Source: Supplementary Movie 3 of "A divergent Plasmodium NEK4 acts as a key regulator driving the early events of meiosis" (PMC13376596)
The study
The authors tag NEK4 with GFP at its own gene, film living parasites after gametocyte activation, and compare normal parasites with ones lacking the nek4 gene, to learn what this kinase does while the fertilised cell (zygote) starts meiosis and develops towards the motile ookinete.

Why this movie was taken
It belongs to the live imaging of normal early zygotes. It is a single-panel close-up of one PbNEK4-GFP zygote taken from the wider field in Supplementary Movie 2; the nek4 gene is not deleted and no drug treatment is mentioned. Green is NEK4-GFP; blue is Hoechst, which stains DNA and marks the nucleus. Filming starts at 2 h post-activation. The printed clock is minutes:seconds from the start of filming and runs from 00:00 to 09:00 over 55 frames, so about 10 s per frame; playback is 50 times real speed. Scale bar 5 µm. Part of a neighbouring green object may show at the frame edge.

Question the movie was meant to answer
Where are the NEK4-GFP signal and the nucleus inside a living early zygote, and does either change position, shape or brightness over several minutes?

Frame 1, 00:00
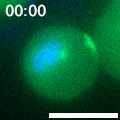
The cell is a fertilised female gamete about two hours after gametocyte activation, a stage when, from other work, *Plasmodium* zygotes replicate their DNA to about 4C, enter meiosis without dismantling the nuclear envelope, and begin building the polarity of the future ookinete. NEK4 is a NIMA-related kinase, and earlier knockouts showed that zygotes need it for differentiation and meiosis (PMC11414920); how it acts is less clear. Because GFP sits on the endogenous gene, its signal reports where the native kinase gathers, and Hoechst shows the DNA.

The zygote is still round, about 5.5 µm across, with no protrusion, yet it is already asymmetric inside. NEK4 fills the cytoplasm and is brighter across the elongated, off-centre nucleus, so a diffuse pool probably lies inside it. The kinase concentrates further at two places: a small focus against the nucleus, on the side facing the cortex, and there a streak roughly 1.5 µm long. The nuclear focus is probably at the microtubule-organising centre. The cortical patch may mark the emerging apical end, since a phosphatase, PP1, forms a peripheral focus at this age where the ookinete later protrudes (PMC8213788), but no marker here identifies either structure. The movie can test whether these sites stay fixed, and whether the nucleus moves relative to them.

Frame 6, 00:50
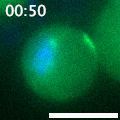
The zygote is moving its nucleus while the cortex stays put, so the two NEK4 sites are not rigidly linked. The nuclear NEK4 focus swept about 0.8 µm around the nuclear margin in the first 20 s, paused, then shifted another 0.4 µm by 00:50 as the DNA mass swung upright, roughly 30° overall. The cortical patch and cell outline barely moved, which argues against the whole cell rolling.

The focus began on the nuclear flank, nearly 40° off the long axis, and is now within about 15° of it, near one tip. It lies about 2.6 µm from the patch instead of 2.1, so its facing the patch at the start was not a fixed alignment. If it marks the microtubule-organising centre, cytoplasmic microtubules probably pull or push there and turn the nucleus, as in the fission yeast "horsetail" movement of meiotic prophase, where microtubules act on the spindle pole body (PMC4831013). The focus could instead be sliding over the envelope, or the nucleus rolling about its long axis or tilting in depth, which would also explain its narrower profile and the slightly fainter focus.

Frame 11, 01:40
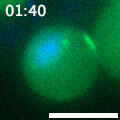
The zygote has reversed the nuclear swing, so the nucleus is now moving back and forth rather than drifting one way. The nuclear NEK4 focus held still until about 01:00, then advanced in two main steps, around 01:20 and 01:40. It covered about 0.9 µm and now lies about 1.8 µm from the cortical patch, closer than at the start. The DNA followed, its centre shifting roughly 0.6 µm as its long axis tilted about 20° toward the patch, which stayed fixed.

The focus moved farther than the DNA and now sits just ahead of it, as expected if force acts at a microtubule-organising centre and the nucleus trails behind. The small gap could be DNA-poor nucleoplasm under the envelope, since Hoechst does not show the envelope itself. Motor pulling in bursts is my guess for the steps. The focus blurred near 01:10 and then sharpened, so some of the motion is probably in depth. The approach hints at a link to the patch, but no filament is visible between them.

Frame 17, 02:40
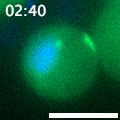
The zygote has swung its nucleus back again, making a second reversal and strengthening the case for oscillation. The nuclear NEK4 focus hovered near its closest approach to the cortical patch until about 02:20, then retreated roughly 0.4 µm within a single 10 s step. The DNA turned about 20° toward upright and its centre moved roughly 0.5 µm in that same step. The patch did not move and is now about 2.2 µm from the focus, so the earlier approach was not the start of a lasting docking.

The focus kept its distance from the DNA centre and turned through about the same angle, so the two moved nearly as one body. This favours a focus fixed to the nuclear envelope over one sliding along it. A pause followed by an abrupt return would fit a microtubule losing its grip on the cortex, or an opposing pull taking over; both are guesses. The focus faded around 02:00–02:20 and then sharpened, so some tilt in depth is likely.

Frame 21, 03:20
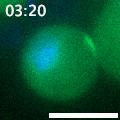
The zygote keeps its nucleus moving, but the motion now probably runs partly in depth. The nuclear NEK4 focus stayed at its DNA tip through 03:00. By 03:10 it had shifted about 0.3 µm toward the cortical patch and smeared into a faint streak, while the DNA leaned the same way. By 03:20 it could no longer be seen. The Hoechst mass became dimmer, blurrier and shorter as the focus was lost, so the simplest reading is that the nucleus tipped, carrying the focus out of the focal plane.

NEK4 could instead have left this site within 10–20 s, but that alone would not blur the DNA. The patch also dimmed, so a small focus drift may contribute, yet it remains a defined streak in the same place. This fits a mobile nucleus and a stable cortical site. If the focus returns at the same DNA tip, tilting becomes more likely than dispersal, though re-recruitment could look similar.

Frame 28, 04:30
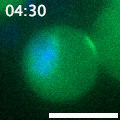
The zygote is still turning its nucleus, and its NEK4 focus came briefly back to the nuclear tip before fading again. The DNA lengthened by 03:40 while still leaning toward the cortical patch, then swung about 30° to upright by 04:00, its centre moving roughly 0.4 µm. At that moment a soft but distinct focus, weaker than before, sat at the DNA tip about 2.7 µm from the patch. In the next 10 s the DNA moved back about 0.3 µm and began leaning toward the patch again, after which it changed little, apart from a slight further lean, through 04:30.

From 04:10 the focus is again only a weak haze along the same tip and flank, about 2.5–2.6 µm from the patch. Its reappearance as the DNA regained length favours a nucleus that tipped in depth and carried an intact focus in and out of the focal plane, though NEK4 partly dispersing and reaccumulating would look similar. The patch stays in place as a defined streak, flickering only slightly, so loss of focus across the whole cell is a poor explanation. The DNA is now brightest near its middle, which may reflect tilt as much as any chromatin rearrangement.

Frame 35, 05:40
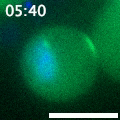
The zygote brings its nuclear NEK4 focus back into view at the same DNA tip, then swings that tip away from the cortical patch. This return makes tilting the likelier explanation for the earlier losses, although local re-recruitment of NEK4 remains possible.

At 04:40 the DNA leaned about 20° further toward the patch. A small focus showed by 04:50, about 2.2 µm from the patch. It then retreated roughly 0.5 µm in 10 s and another 0.3 µm by 05:20, and has since slowed at about 3.1–3.2 µm, its farthest yet. Between 04:40 and 05:30 the DNA turned roughly 45°, its focus-bearing tip moving away from the patch, so the nucleus pivots as well as shifts.

The motion is again a fast swing followed by a pause, probably driven by transient microtubule forces at the focus. The focus is now a short streak along the nuclear margin, perhaps an elongated organising centre seen side-on. The patch stays put.

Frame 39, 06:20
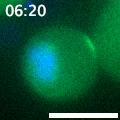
The zygote carries its nuclear swing further away from the cortical patch, then turns the nucleus back and probably rolls it about its own long axis. The nuclear NEK4 focus moved about 0.3 µm per 10 s until 06:00, reaching about 3.6 µm from the patch, its farthest yet. The DNA leaned with it while the opposite end swung slightly the other way, so the nucleus was again pivoting. The hold at 05:40 was therefore only a brief pause.

By 06:10 the focus overlapped the DNA edge. Within the next 10 s the DNA turned about 15° more upright and became broader and brighter without shortening, and the distinct focus gave way to a faint haze on the patch-facing side, farther off the nuclear axis. Tipping end-on should have shortened the DNA, as it did when the focus vanished at 03:20, so a roll that turns a broader face of a flattened nucleus into view fits better. Replication cannot raise DNA content that quickly; more DNA entering focus, or chromatin compaction, is likelier. The roll would also carry the focus out of the focal plane, a simpler reading than NEK4 release. The patch looks slightly thinner but stays in place.

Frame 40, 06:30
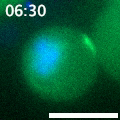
The zygote continues its return swing, pulling the nucleus back toward the NEK4 cortical patch. In 10 s the DNA centre moved roughly 0.5 µm, and its long axis passed upright to lean slightly toward the patch, while the cell outline barely changed. This is another fast reversal soon after the farthest excursion, as expected if opposing forces on the nucleus alternate, probably through microtubules.

NEK4 beside the nucleus remains a diffuse haze, now on the flank facing the patch and about 2 µm from it. The haze moved with the DNA, so it is probably the same nuclear site, though partial dispersal of NEK4 remains possible. It lies roughly 50° off the nuclear long axis, against about 15° at 06:10. The DNA has widened again, to about 2 µm, keeping its length and showing separate lobes. Together these support a nucleus that has rolled about its long axis, with the focus carried sideways and out of focus.

The cortical patch became brighter and thicker in the same place. NEK4 recruitment could do this, but after its thinning at 06:20 a small focus change is likelier, so I would not link it to the nuclear approach.

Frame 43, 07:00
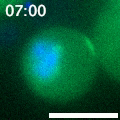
The zygote brings its NEK4 nuclear focus back into view while the nucleus slows. The DNA edged about 0.1 µm further toward the cortical patch by 06:40, swung back to upright by 06:50, its centre moving about 0.3 µm, then nearly stopped. Part of that shift is shared by the patch, so this swing is smaller than the earlier ones.

By 07:00 the haze had gathered into a soft but distinct focus at the patch-facing shoulder of the DNA, about 2.3 µm from the patch and nearly 50° off the nuclear axis. Another loss and return at the nuclear margin again favours a persistent, envelope-attached site that moves in and out of focus, though NEK4 reaccumulation could look similar. The DNA still shows two lobes with a shallow cleft, and the lobe away from the focus carries slightly less NEK4, probably an uneven nucleus whose broad face is now in view.

The patch thinned and dimmed as the focus sharpened. Bleaching would not give these opposite changes; a slight depth shift or cell tilt could, and NEK4 loss from the cortex is possible but unproven.

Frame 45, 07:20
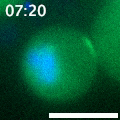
The zygote resumes moving its nucleus, first sliding it and then pivoting it, so the slowing at 07:00 was another short pause. By 07:10 the DNA had shifted about 0.2 µm, mostly along its own length, with little change of tilt, and the nuclear NEK4 focus moved by about the same amount without fading. In the next 10 s the DNA turned roughly 20°: the end carrying the focus swung away from the cortical patch while the opposite end swung toward it. This repeats the pivoting of the earlier retreats and would fit forces, probably from microtubules, that turn the nucleus as well as shift it.

The focus travelled about 0.4 µm with the turning end and by 07:20 was only a faint smudge at that shoulder, about 2.7 µm from the patch. It kept the same place relative to the DNA, so a small movement in depth explains the fading better than sliding, but partial NEK4 release remains possible. The patch dimmed at 07:10 and partly recovered in place, so its earlier thinning was not lasting NEK4 loss.

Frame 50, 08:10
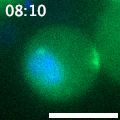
The zygote now shifts its cortical NEK4 patch as well, which had stayed fixed only up to about 07:40. In the next 10 s the patch jumped roughly 0.8 µm along the cell edge and broadened inward, while the DNA centre moved only about 0.2 µm. It advanced another 0.6 µm by 08:10, narrowing again, although the cell outline stayed nearly still. In all it travelled about 30° around the cell. Rolling of the cell is one simple cause, with the broadening being a sheet of NEK4 seen obliquely, but the patch could have slid within the cortex.

The nuclear NEK4 focus reappeared by 07:30 at the same DNA shoulder, supporting movement in depth over release. It then edged away from the patch and moved about 0.5 µm in the last 10 s, as the DNA turned about 17° and shifted nearly as far, reaching roughly 4 µm, its farthest yet. The nucleus turned opposite to the patch's travel around the cell, so an in-plane roll cannot explain both: nuclear pivoting continues independently, probably through microtubules.

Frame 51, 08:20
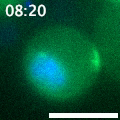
The zygote carries on the swing begun at 08:00, now sliding its nucleus more than turning it. In 10 s the DNA centre and the nuclear NEK4 focus both moved by about 0.3 µm, in roughly the direction of the previous step and along the nuclear long axis, while the axis turned a further 8° in the same sense. The separation between focus and cortical patch hardly changed, at about 3.9 µm, so this is not a return toward the patch. Their shared motion again fits a focus attached to the nuclear envelope.

The focus is at the trailing end this time, unlike the approach at 01:40, when it moved ahead of the DNA. A pull at the focus alone would not explain this step. Microtubules at that end may push against the nearby cortex, or a force may act elsewhere on the nucleus; no microtubules are labelled to decide.

The patch paused at its new position while the cell outline stayed nearly unchanged, so this slide is not whole-cell drift. The neighbouring cell beside the patch is losing NEK4 and Hoechst signal in place, perhaps by leaking or sinking out of focus; the patch jumped before this fading became obvious, so I would not make it the cause.

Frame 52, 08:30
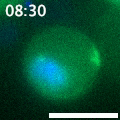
The zygote's nuclear slide has nearly stopped, leaving a small pivot at the end of the swing. In 10 s the nuclear NEK4 focus moved roughly 0.3 µm while the DNA centre moved only about 0.1 µm, and the nuclear long axis turned by about 6°, still in the same sense. The focus end therefore swung most, and the focus stayed about 3.9 µm from the cortical patch. Turning about the far end of the nucleus fits a force, probably from microtubules, acting near the focus.

The patch hardly moved along the cell edge and looks slightly broader and dimmer, so rolling of the whole cell can account for little of this turn.

The focus is fainter and now overlaps the DNA tip, and the DNA has become narrower and dimmer, as in earlier rotations in depth, which explains its fading more simply than NEK4 release. The neighbouring cell has now lost well over a third of its signal since 08:00 in the same place, while this zygote stays bright, so whatever is happening there is confined to that cell.

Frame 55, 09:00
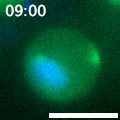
The zygote ends the film with its nucleus in another pause. Over these 30 s the nuclear NEK4 focus moved no more than about 0.2 µm per step near its place at the DNA tip, roughly 4 µm from the cortical patch, and the DNA axis rocked by less than 10°. The focus became clearer by 08:50, so the fading at 08:30 was not lasting NEK4 release. By 09:00 both it and the patch had softened together while the DNA stayed bright. The cell outline also shifted slightly, so a small depth or whole-cell shift explains this better than NEK4 leaving both sites at once.

Across nine minutes the DNA kept swinging in bursts separated by pauses, with diffuse NEK4 staying over the nucleus and the focus returning to one nuclear pole, probably the microtubule-organising centre. The cortical patch persisted but shifted after 07:40. The neighbouring cell has lost more than half of its signal since 08:00, but this zygote kept its NEK4 and round shape, so nothing suggests that it ruptured too. These movements precede any visible ookinete outgrowth here. This movie cannot show whether NEK4 drives them or whether microtubules do the pulling.

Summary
The zygote keeps native NEK4 in its cytoplasm, in a brighter diffuse pool over the nucleus, and at two concentrated sites: a focus at the nuclear margin and a streak on the cortex. The nuclear focus is probably a microtubule-organising centre and the streak may be the nascent apical end, though neither is marked here. From the first frames the nucleus moved in bursts, often 0.3–0.5 µm within 10 s, separated by pauses. It approached the cortical patch by 01:40, swung back by 02:30, and tipped the focus out of view at 03:20. Further swings took it away until 06:00, back by 06:30–06:40, then away again to about 4 µm by 08:10. Around 06:20 the nucleus probably also rolled about its long axis. The focus stayed near one end of the DNA, as expected for a site attached to the nuclear envelope. The patch held still until about 07:40, then shifted about 1.3 µm along the cell edge. Microtubule-based force is the likely driver, as in fission yeast meiosis (PMC4831013), but remains a guess. The cell stayed round, while a neighbour lost more than half its signal after 08:00.

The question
The movie answers position clearly, shape and brightness only partly. At 00:00 NEK4 lies in the cytoplasm, across the off-centre nucleus, in a focus beside it and in a cortical streak. By 09:00 the nuclear long axis has turned about 100° net, and the focus lies about 4 µm from the patch instead of 2. The patch is at its new position from 08:10. The focus was invisible at 03:20, returned briefly at 04:00 and clearly by 05:10, and was diffuse around 06:20–06:50 before returning, so movement in depth is likelier than NEK4 release. At 03:20 the DNA shortened, which fits tipping; at 06:20–06:40 it widened from about 1.7 to 2 µm without shortening, which fits a roll. One focal plane cannot fully separate these from true reshaping.

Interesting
The nucleus moves in stop-and-go reversals, with the NEK4 end leading at 01:40 but trailing at 08:20. This could mean alternating pulling and pushing, resembling the fission yeast horsetail movement. A companion film of a zygote of the same age carrying the microtubule-binding protein EB1-GFP shows an EB1 focus at one end of a nucleus that travels around the cell, sometimes ahead and sometimes behind. I am confident of the motion, not of its cause. Labelled tubulin, microtubule inhibitors, dynein depletion and nek4-null zygotes filmed in 3D would test it.

The nuclear focus and cortical patch are not held at a fixed distance: their separation ranged from about 1.7 to 4 µm in projection. Nuclear orientation and cell polarity may therefore not yet be coupled at this stage. I am moderately sure, from one cell. 3D tracking of both sites into ookinete outgrowth would show whether they later align.

The patch shifted after 07:40 while the cell outline barely moved. It could be cell rolling or a mobile polarity site, and the nucleus turned the opposite way, so simple rolling in the image plane cannot explain both. My confidence is low. Imaging NEK4 with an apical marker such as ISP1, which is already polarised in zygotes (PMC3828762), and a fixed surface landmark would separate these.

